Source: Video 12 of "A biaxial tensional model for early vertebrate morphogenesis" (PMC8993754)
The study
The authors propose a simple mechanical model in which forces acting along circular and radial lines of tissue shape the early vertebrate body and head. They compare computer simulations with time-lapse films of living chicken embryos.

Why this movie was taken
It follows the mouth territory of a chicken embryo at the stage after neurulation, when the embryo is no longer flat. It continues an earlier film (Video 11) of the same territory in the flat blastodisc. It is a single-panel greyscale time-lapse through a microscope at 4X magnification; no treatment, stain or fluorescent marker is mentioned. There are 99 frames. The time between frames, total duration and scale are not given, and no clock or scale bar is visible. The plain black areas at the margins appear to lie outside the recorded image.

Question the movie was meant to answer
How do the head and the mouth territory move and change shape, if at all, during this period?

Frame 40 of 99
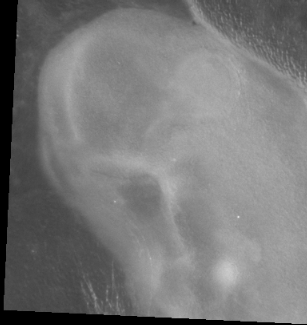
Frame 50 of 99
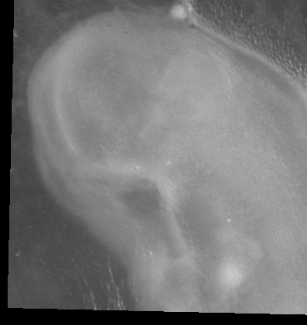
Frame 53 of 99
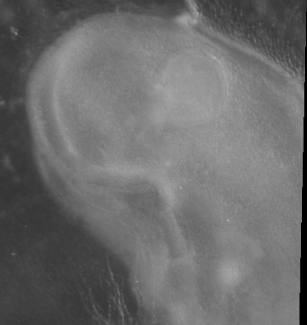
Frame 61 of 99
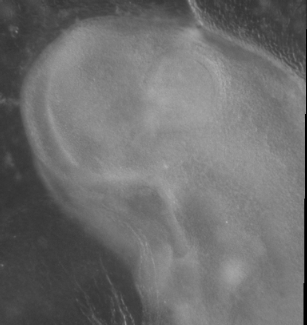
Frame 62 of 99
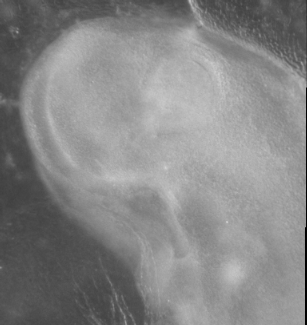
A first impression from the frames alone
Three persistent landmarks suggest the mouth territory shortens across most of the film and continues after in-plane flexure stops. Seen: the spot, the speck and the bright body can be followed from about frame 34 to the end. By eye on the contact sheets, the spot-to-speck distance changes little up to about frame 61, then falls to roughly three quarters of its starting value or less by frame 99. The speck-to-body distance changes less, and the whole triangle turns. The loss is mostly along the brain-floor-to-jaw direction. It continues from frame 81 to 99, when the forebrain no longer tips forward. Inference: shortening under the head and flexure may be partly separate processes, so the mouth territory could be compacting in its own right, as a contracting ring would predict. Roll out of plane, or landmarks at different depths, could produce the same foreshortening.

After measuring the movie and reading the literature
Chick cheek patch shrinks after head stops tipping
In one filmed chick embryo, one of three landmarks used to measure shortening under the head proves to be a loose speck and a rigid roll could explain their spacing, but a patch of cheek beside the mouth region does shrink in both directions while the forebrain keeps roughly its size and, for part of that time, has stopped turning in the image.

As a chick embryo's head bends, the paper says the mouth edges keep constricting. The first reader tried to separate constriction from bending with three landmarks.

What went against that comes first. One of the three, the speck, is not tissue: it slides 9.6 px in three frames while 9 of 9 patches at and around it move at most about 2 px. The triangle cannot decide the cause, since a rigid turn fits it, but so would a uniform shrink. The head visibly rolls towards profile. Two round bodies at the jaw end do not approach each other. Repetition could not be tested: of five other movies opened, none allowed the measurement, and movie 15 was too poor in texture.

The distances themselves largely behave as described. Spot to speck falls to 0.68 of its start by frame 99; spot to body holds to about frame 88 and then falls to 0.81. The tissue first beneath the speck approaches the spot to 0.78 by frame 94.

Dense tracking gives the useful result. A rigid patch, however tilted, keeps at least one direction unshortened wherever it is locally flat. In three late stretches (62-72, 81-90, 90-99) the cheek patch shortens along both axes in 17 of 18 windows, 13 of 18 with a bootstrap interval below one. The forebrain gives 0 of 15 by that interval. A rigid textured sphere, rolled eight ways, gives 0 of 48, so curvature does not mimic it. Two tracking methods agree on the whole patch. Earlier the cheek effect is weak, 2 of 8, and I do not claim it there. In 81-90 the forebrain's in-plane rotation is about zero; in 90-99 it may resume slightly. The optic vesicle may also shrink late.

The mouth and strand region does not show the same: 2 of 18 windows, and the methods disagree on whether its shortening is one-axis. So a mouth ring compacting in its own right is not shown, nor excluded.

Seen: biaxial shrinkage of one patch in the image of one embryo. Untested: the layer, cause, force and anatomical identity, and three-dimensional size. Texture from two depths could still mislead.

The paper shows this experiment as four stills in Fig. 9, panel b, without tracking; its PIV is for the flat stage. Figs 8c and 10 do not address it. The nearest opened study maps contraction in the nasal territory. What remains new is modest: another local facial contraction, beside the mouth, that continues when in-plane turning has paused.

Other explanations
A. Out-of-plane roll and differing depths explain everything. For: triangle and seven-point rigid fits, visible turn. Against: cheek 13 of 18 windows vs rigid-sphere control 0 of 48. Remaining escape: texture from two depths mixed in the transmitted image. 0.18 as the whole account; as the cause of much of the three-landmark change, likely.
B. The mouth ring itself compacts, as the contracting-ring model predicts. For: whole-box NCC area falls in the mouth/strand box (0.953x0.901, 0.982x0.952, 0.973x0.935 in the first three stretches; similar). Against: only 2 of 18 late windows are biaxial by interval, optical flow is nearly one-axis (0.993x0.922 in 62-72), and the last stretch is 1.051x0.934. 0.1 as the source of the effect seen; not excluded.
C. Landmark or splice artefact. Certain for the 45-48 step in the speck curves; under 0.05 for the cheek, measured inside unspliced stretches with synthetic rotations and contractions recovered within 0.01 by optical flow.
D. Decline of the embryo in culture. For: fast change in 95-99 and shed material at the head edge. Against: effect already in 62-72. May add to the end.

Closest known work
Nearest opened: PMC9674774 (passages read; nose morphogenesis). Same: PIV and strain maps of local contraction of chick facial surface, in the oculo-nasal territory before the nasal pit, plus contraction of the mouth sector at the flat stage. Different: territory and stage, and no comparison with head rotation in the passages read. Left as new: a biaxial contraction of a patch beside the mouth territory, continuing while in-plane forebrain rotation is about zero. PMC8993754 (opened, source): mouth-edge constriction during flexure, in words and stills. Not opened, abstracts only: PMC5155537 (directional movement assembling lens and otic placodes), PMC13223115 and PMC6461694 (mandibular arch cell behaviours), PMC3115907 (placodal ingression imaging).

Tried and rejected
Speck as tissue landmark: it hops. A check tracks of the spot after 80 and the body after 92 were wrong and replaced in a check. Rigid triangle fit: no power, shrink control passes. Ventral optical flow in 90-99 failed near the black border (0.682 vs 0.918 by step size) and in 81-90 varied (area 0.951 vs 1.017), a check: not used. NCC over 81-99 in one go lost the forebrain (n=3) and gave an optic-vesicle value with 3 px residual, a check: not used. The optic vesicle also loses area in 81-99 (0.927, 0.929), with 1.2-1.4 px residuals: not interpreted, but it means that the cheek may not be the only shrinking part. Forebrain area itself dips late (0.95-0.99). Movie 15 map too noisy. Searches 22-24, 27-29, 31, 32, 37 returned no strain map of this territory among titles and abstracts.

